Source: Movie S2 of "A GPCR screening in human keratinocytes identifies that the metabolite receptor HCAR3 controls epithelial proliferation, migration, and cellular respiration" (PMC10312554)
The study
The authors profile the GPCRs expressed in cultured human epidermal keratinocytes, then knock down or overexpress selected receptors and examine cell behaviour. One of these is HCAR3, a Gαi-coupled metabolite receptor found only in higher primates.

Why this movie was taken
It is the overexpression arm of the scratch-wound experiments. The cells are N/TERT2G immortalised human keratinocytes carrying a doxycycline-inducible, HA-tagged HCAR3 (iHCAR3). A confluent layer in a 96-well plate was scratched with a wound maker and followed by time-lapse on a Keyence BZ-X700 microscope with temperature and CO2 control. Two panels are stacked: top, -Dox (no doxycycline, receptor not induced); bottom, +Dox (receptor induced). Images are greyscale without a fluorescent marker; the exact contrast method is not stated. One frame every 15 min for 24 h; no clock is printed. Scale bar 100 µm.

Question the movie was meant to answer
Does inducing HCAR3 change how the keratinocytes behave after a scratch, including their movement and their contacts with neighbouring cells, compared with uninduced cells?

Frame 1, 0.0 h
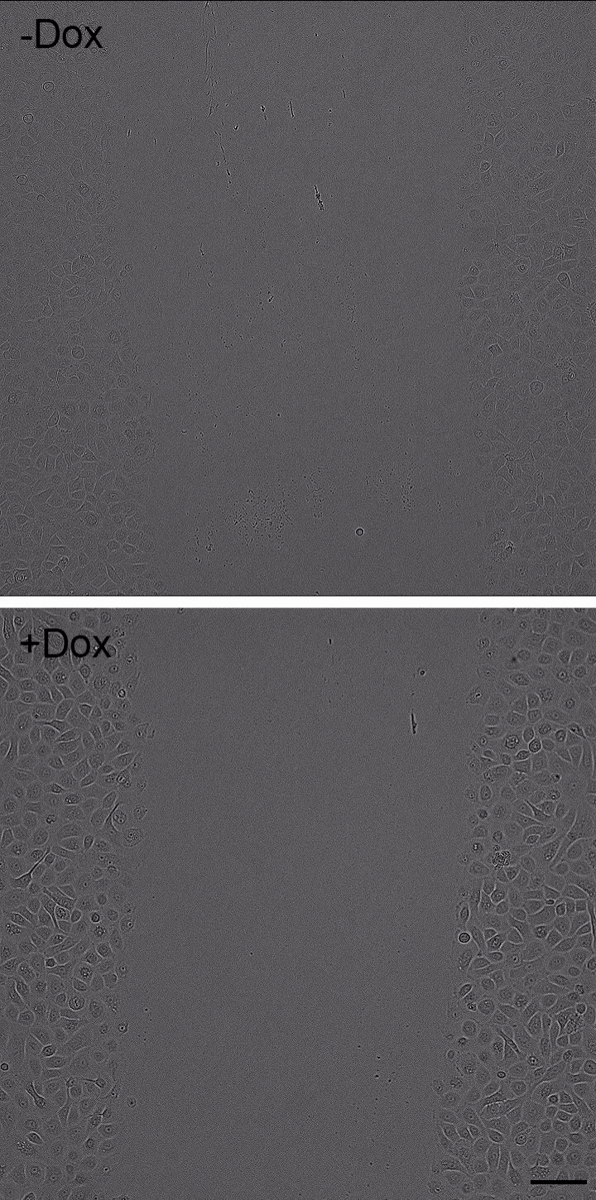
Human keratinocytes normally form a cohesive epidermal sheet, joined by E-cadherin adherens junctions and desmosomes and anchored to the substrate by integrins. When a scratch removes their neighbours, cells at the margin typically lose contact restraint, polarise, extend Rac-driven lamellipodia and advance while their junctions pull the follower cells along. HCAR3 signals through Gαi, which lowers cAMP, and released Gβγ can reach PI3K, Rho-family GTPases and the actin cytoskeleton. Inducing it could therefore alter both crawling and cell-cell cohesion. Doxycycline switches on the receptor only in the lower culture; whether an added or self-produced ligand activates it is not stated.

At the start, both sheets have just been wounded and migration has not visibly begun: each faces a cell-free gap roughly 600 µm wide, with no broad lamellipodia evident at the margins. The induced margin is ragged, with small rounded cells and fragments that were probably damaged or loosened by the scratch. Behind it, induced cells look compact and sharply outlined, some spindle-shaped, whereas uninduced cells appear flatter and more continuous. HCAR3 made before wounding might already have weakened spreading or contacts, but the upper panel's fainter contrast, possibly from focus, makes that comparison uncertain. The gaps match, but whether the sheets are equally dense cannot be judged at this contrast, and density by itself affects closure and cohesion.

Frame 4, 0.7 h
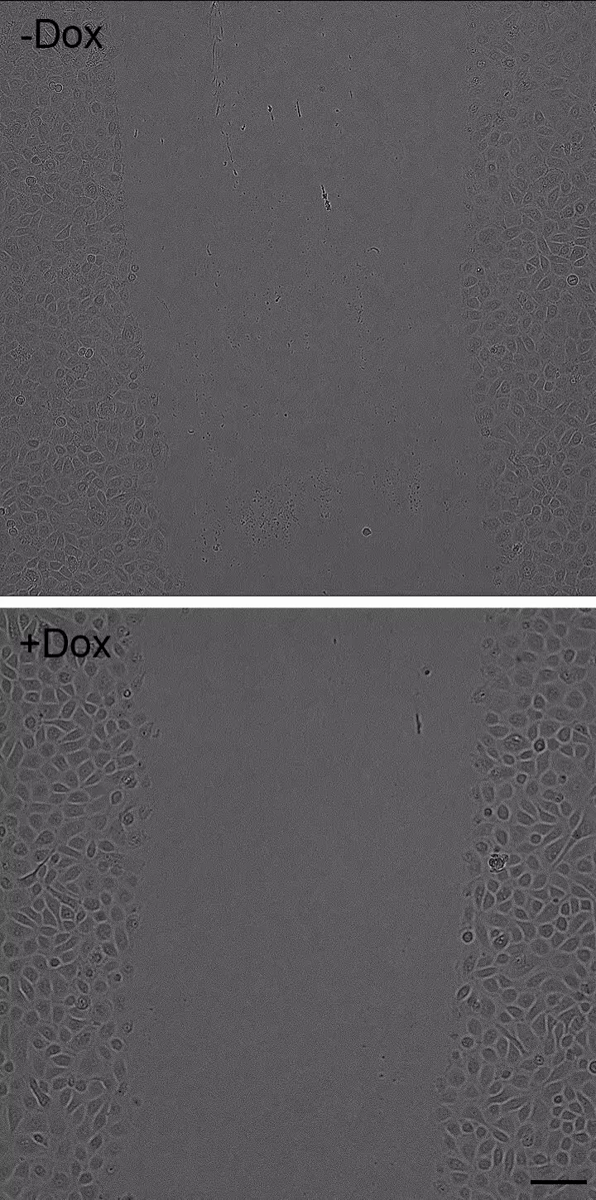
Neither sheet has begun to close its wound: the opposing margins stay about 600 µm apart, and their small shift matches that of the debris in the gap, so it is field drift rather than migration. This lag is expected, because keratinocytes at a new edge generally need time to reseal, polarise their actin and build new integrin adhesions before they can pull on the sheet. The first sign of preparation is flattening: a few margin cells, most clearly uninduced ones, already carry a pale, flat fringe up to about 20 µm wide toward the gap, probably an early lamella, although it does not yet move the edge.

In the induced culture, a spindle-shaped cell beside a rounded neighbour near the edge broadens and fades in place. Other induced outlines change as the plane of focus shifts, so flattening and optics cannot be separated here. Uninduced cells, now better focused, also appear compact and polygonal, so the flatter look noted earlier was at least partly optical and gives little evidence for a pre-existing receptor effect. One uninduced cell near the left margin divides: it is elongated with two separated dark masses at 0.5 h and two touching round cells at 0.7 h, so wounding has not stopped cells already in mitosis.

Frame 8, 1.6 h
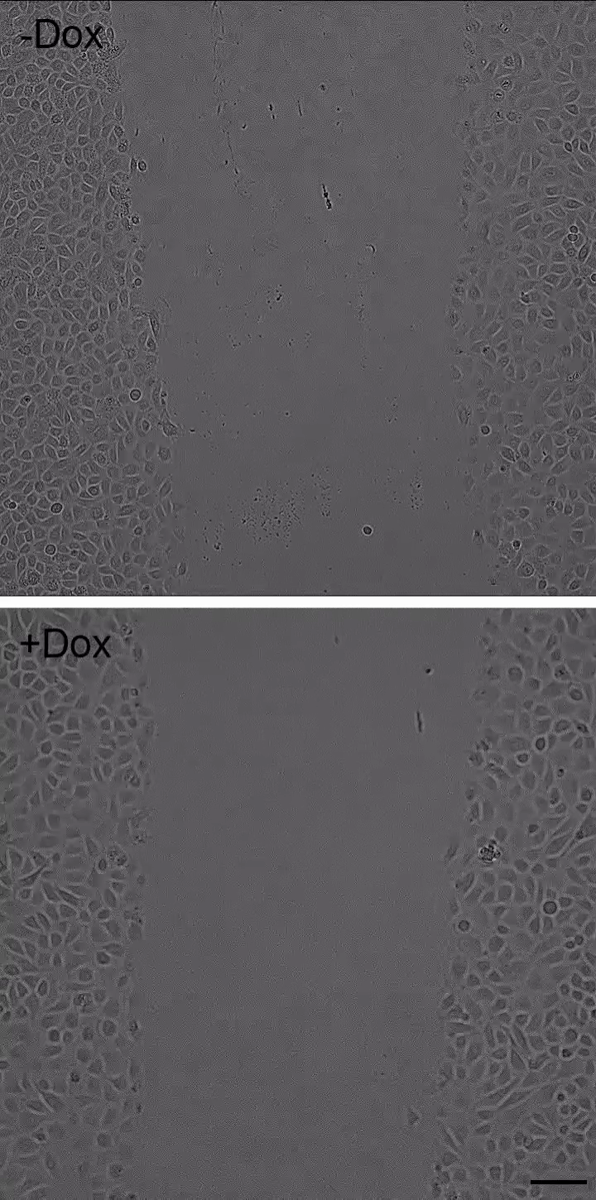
Both keratinocyte sheets have now left the lag phase and begun to migrate. Their margins advance by up to a few tens of micrometres against stationary debris in the gap, unevenly along each edge: on both sides of the uninduced wound, but mainly on the right of the induced one. With and without HCAR3, edge cells flatten and poke forward, as expected once Rac-driven actin protrusions gain new integrin adhesions.

In the induced culture, a cell cluster or debris lying on the right-hand sheet moves slightly toward the wound, so cells just behind the margin are probably moving too, with junctions still transmitting force. One small triangular cell lower on that edge sits ahead of its neighbours, either a leader with a thin attached rear or a cell losing contact. Inside this sheet one cell divides: it rounds up by 0.9 h, stays round to 1.4 h and is two touching small cells at 1.6 h. A second cell close by rounds up, possibly also for mitosis. Induced cells can therefore complete cytokinesis as migration starts.

The uninduced margin also has projecting cells, so there is no clear receptor-dependent difference yet in speed or cohesion. The sheets do differ in density: uninduced cells are smaller and roughly 1.5 times more crowded (about 1,600-1,800 against 1,100-1,200 cells per mm²). This precedes most migration, so it may confound later differences in packing.

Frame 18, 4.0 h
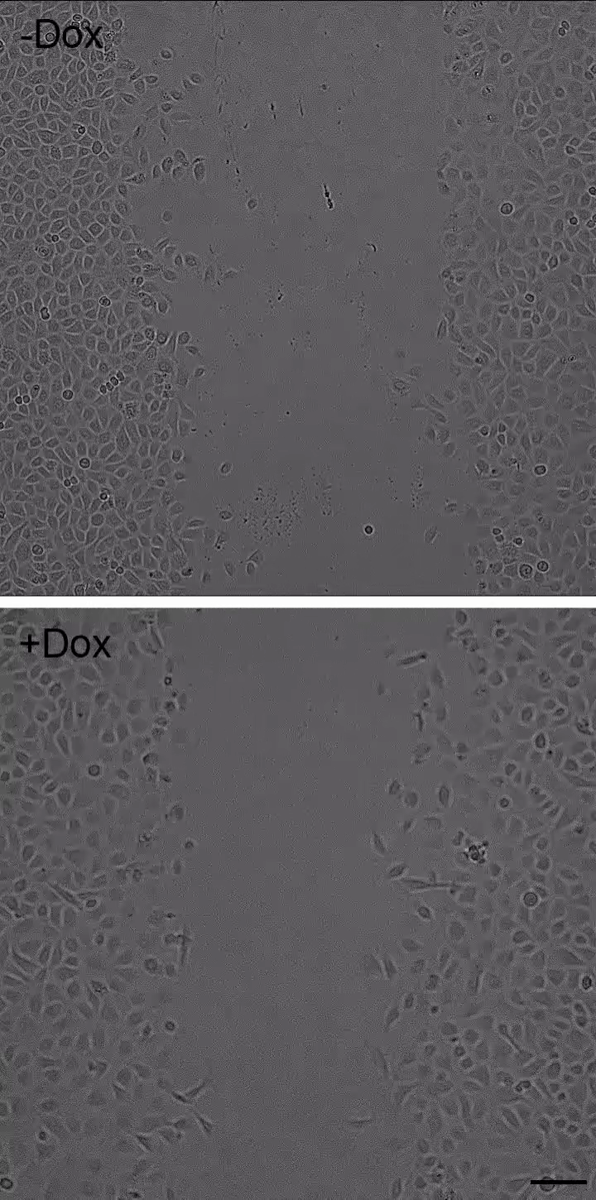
Both keratinocyte cultures are now in active migration, and the induced front is loosening as it advances. On the right, the foremost induced cells move about 100-140 µm into the wound, whereas the cluster and a rounded cell behind them move only about 25-35 µm. The front is therefore outrunning its followers, and gaps open between spindle-shaped cells, one with a long, thin process stretching back toward the sheet. This probably means protrusion and traction are exceeding what junctions can hold, with slow rear release. The small triangular cell noted earlier elongates and now moves ahead without visible neighbours, favouring loss of contact.

Uninduced cells also break away, especially on the left, but more of that sheet stays packed and its gap remains wider. HCAR3-Gαi signalling may promote motility or weaken cohesion, though one field with uneven edges cannot separate these. The rounded induced cell stays round for over two hours, making ordinary mitosis less likely.

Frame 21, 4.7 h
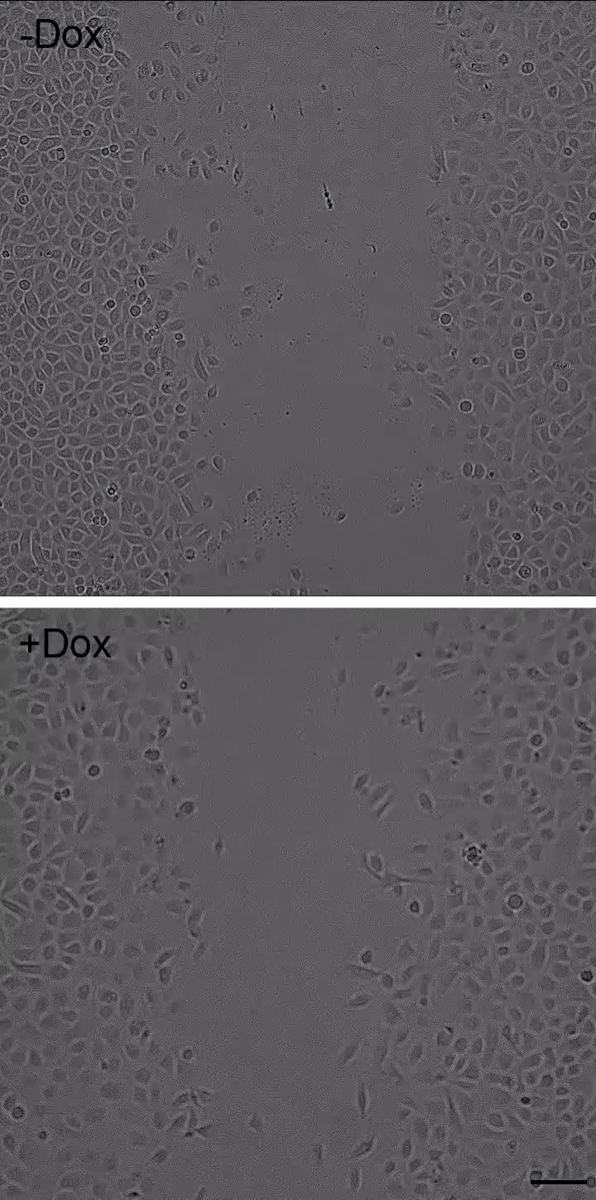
Migration is becoming more individual than sheet-like, most clearly in the induced culture. The small triangular cell keeps crawling ahead and covers roughly 75 µm, and a cell on the left leaves a spindle-shaped group and moves a similar distance alone. The rounded cell in the right-hand sheet shifts only about 25-30 µm and the cluster barely moves, so followers are poorly coupled to the front. Contacts are not abolished, though: small groups still travel together, and cells meet beside the long-tailed cell, whose thin process persists, consistent with slow rear adhesion release. HCAR3-Gαi signalling may make contacts more transient through Rho-family GTPases, but neither ligand nor junction proteins are shown.

Uninduced cells also crawl singly, and just as far. One compact pioneer with no visible neighbours covers about 75 µm in the same 45 minutes. A second, rounded when it arrives, flattens within 15 minutes into a thin, faint profile and then shifts only slightly, probably because new integrin adhesions let it spread in place. Single-cell motility is therefore not receptor-specific; the possible HCAR3 difference is how widely the front scatters.

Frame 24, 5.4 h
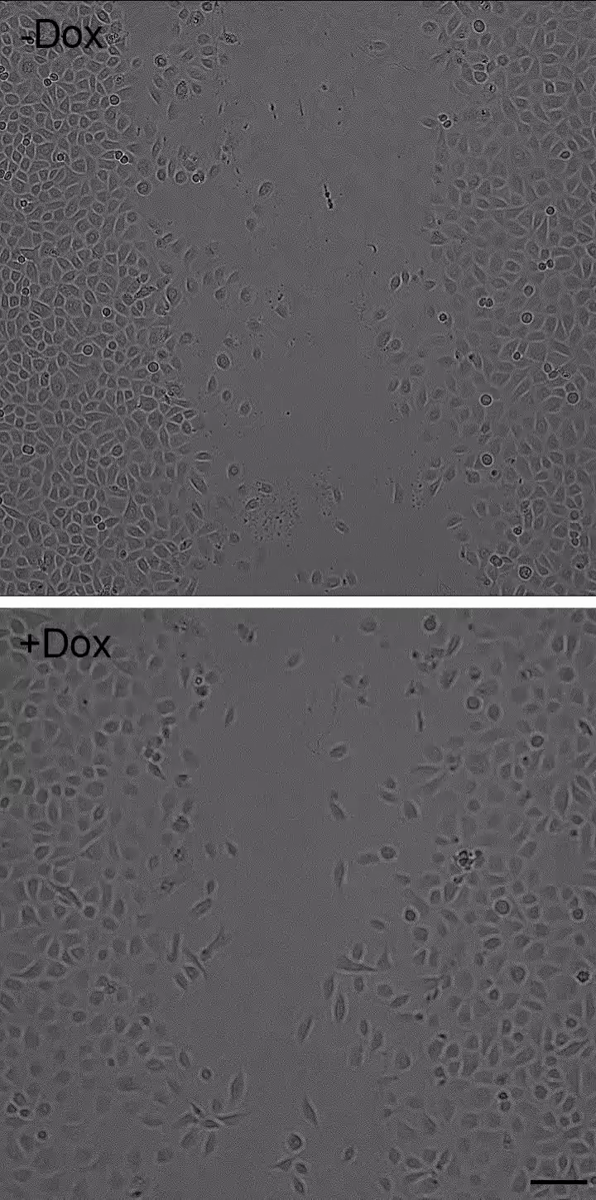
The induced keratinocytes are making and breaking contacts while crawling, rather than advancing as a stable sheet. The long process noted earlier is gone within one 15-minute interval, so its delayed release ended abruptly, probably as rear adhesions failed and actomyosin pulled the tail in. The cells meeting there separate within about half an hour. Just below, several spindle-shaped cells converge into a fan and then partly disperse, as expected if junctions form but do not mature.

A leading cell nearby covers about 85-90 µm in a steady path, near 2 µm/min, while the round cell behind moves only about 25 µm. Protrusion and traction therefore remain strong while coupling to followers is weak. HCAR3-Gαi signalling could tip this balance, but that remains a guess.

Uninduced cells scatter too, ahead of a densely packed, slowly advancing sheet. The induced sheet looks sparser, so lower density could also contribute to its looser front.

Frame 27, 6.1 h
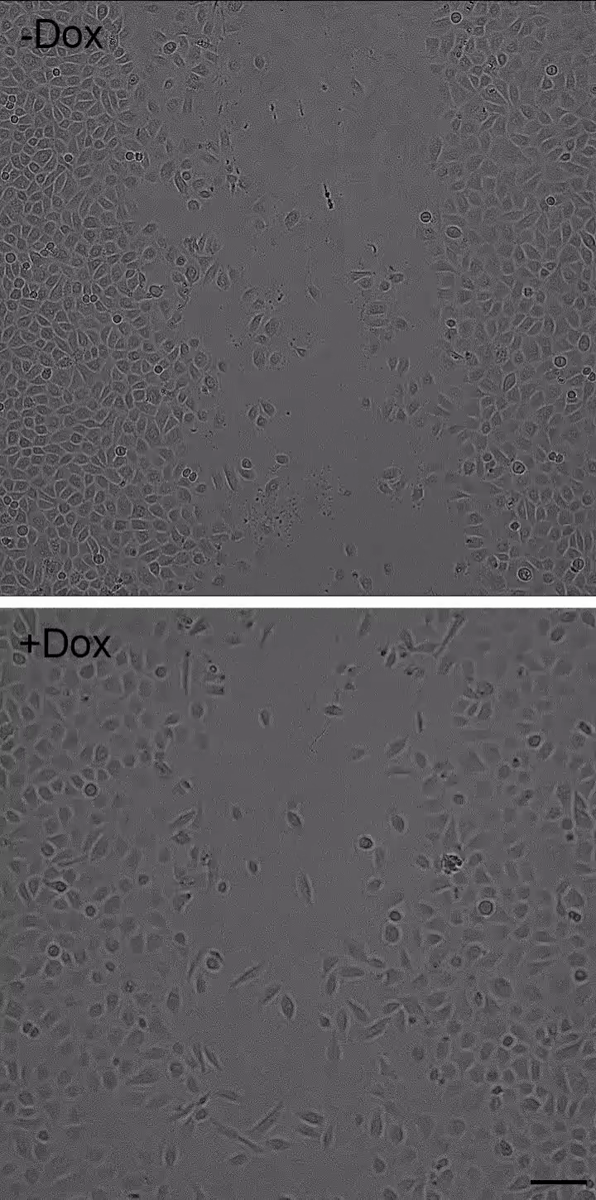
The induced keratinocytes are starting to bridge the lower wound as loosely connected individuals. Spindle-shaped cells from both sides now come within a cell length or two of each other, but wide spaces remain between them and no sealed sheet follows. A leader on the right travels about 90 µm at a steady 2 µm/min, while the rounded cell and cluster behind it move only 25-30 µm, so cohesion still lags traction. The fan of cells noted earlier regathers into a star, stretches out, then loosens within 45 minutes, supporting repeated adhesion that fails to mature. HCAR3-Gαi signalling could contribute, although this remains a guess.

One elongated induced cell ahead of the right-hand sheet appears to round up within 15 minutes. This could be mitotic entry or a loss of adhesion; no division is visible yet.

Uninduced cells also move ahead in loose groups, but those cells look shorter and their sheets stay densely packed. The contrast is thus in cell shape and extent of scattering, not in the ability to detach.

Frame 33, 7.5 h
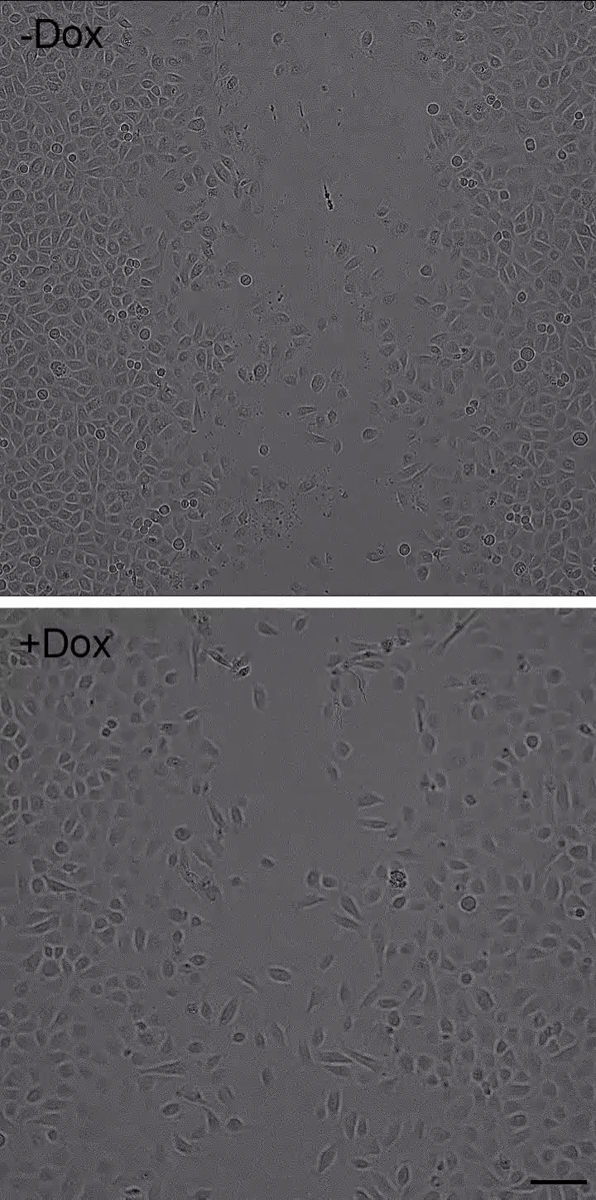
The loosening in the induced culture now reaches behind its front. The cluster on the right-hand sheet, nearly stationary before, travels about 100 µm toward the wound in 1.4 h, while the rounded cell behind it moves only about 30 µm. A spindle-shaped cell appears beneath the cluster around the middle of the interval and probably carries it, so the cluster now tracks one crawler rather than the sheet.

The cell that rounded up ahead of this sheet appears elongated again within 15 minutes, with no visible division. This favours transient adhesion loss and respreading over mitosis. True mitosis looks different: in the left-hand sheet a cell stays round from 6.8 to 7.0 h and is two touching round cells at 7.5 h, so induced cells keep cycling behind the front.

Induced cells from both sides now populate the lower wound, some aligned side by side, but bare spaces persist. They are probably still meeting without building lasting junctions; whether HCAR3-Gαi signalling causes this remains a guess.

Uninduced cells also span their lower wound loosely, while the packed sheets behind them advance, most clearly on the upper left. Scattering into the wound is therefore shared; cohesion behind the front still differs.

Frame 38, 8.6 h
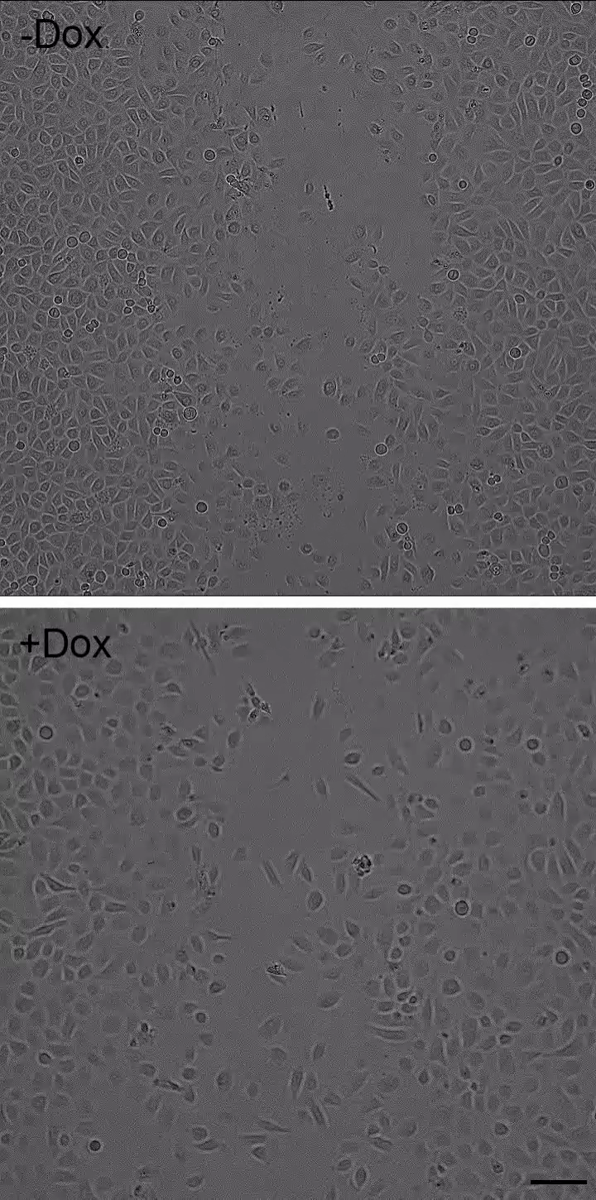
The induced keratinocytes are now crossing their wound as self-propelled individuals, and contact between them is brief but not absent. Granular material riding on a cell from the left margin tracks it inward about 165 µm in 1.2 h, a fairly steady 2.3 µm/min; the cell probably carries or is engulfing scratch debris. The opposing cluster advances only about 65 µm, so cells from the two margins differ in pace. Spindle-shaped cells ahead of it align side by side, part and realign, while several cells within the right-hand sheet gather into a compact group that still holds at the end. Adhesion therefore remains possible, and HCAR3-Gαi signalling, if involved, probably limits how long contacts last.

One correction: the rounded cell behind, still round after seven hours, may be poorly adherent, making it a weaker gauge of follower movement than I implied.

The uninduced sheet's upper left margin moves forward by several tens of micrometres and stays packed, though loose cells precede it.

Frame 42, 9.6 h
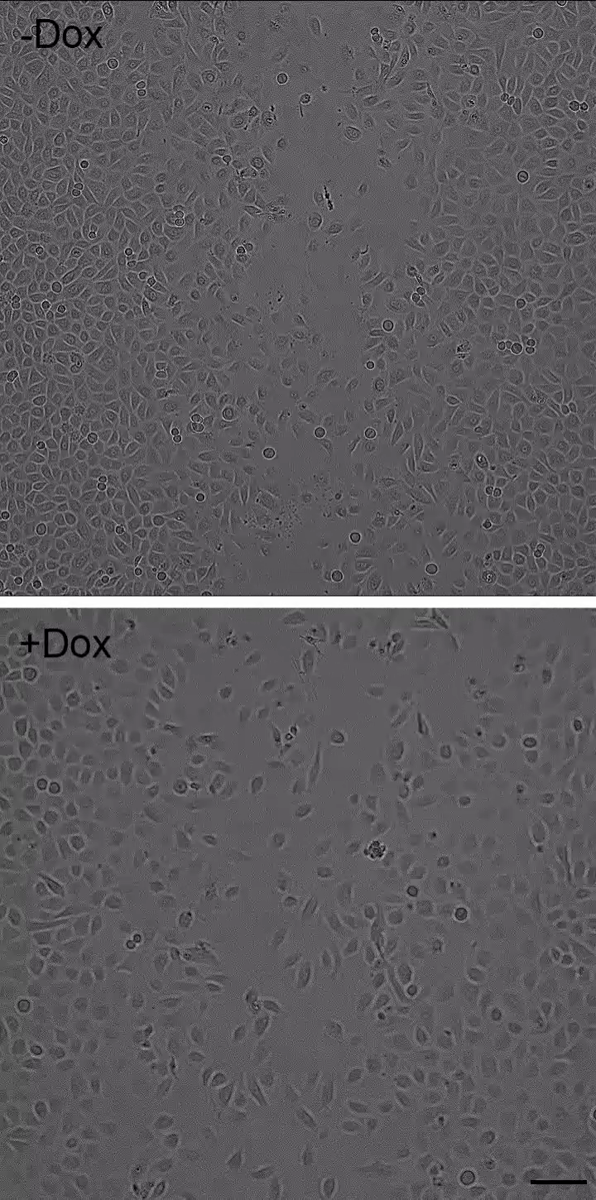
The induced keratinocytes now populate most of their wound, but meeting does not lead to sealing, and some cells turn back. The debris-bearing cell advances about 30 µm, stalls beside spindle-shaped cells from the opposite side, then the debris retreats nearly 100 µm toward its original margin. This resembles contact inhibition of locomotion, in which contact collapses the protrusion and the cell repolarises, although transfer of the debris to another cell is possible. The opposing cluster also drifts about 35 µm back toward its sheet.

Contacts remain short-lived: side-by-side spindle cells stack and disperse within about half an hour, and the compact group that held at 8.6 h loosens, its cells becoming elongated and streaming along the margin. HCAR3-Gαi signalling might favour repulsion or rapid junction turnover, but this movie cannot show which.

Uninduced loose cells also fill the lower wound, while the packed sheets behind narrow the upper gap modestly. The difference therefore remains cohesion more than the ability to enter the wound.

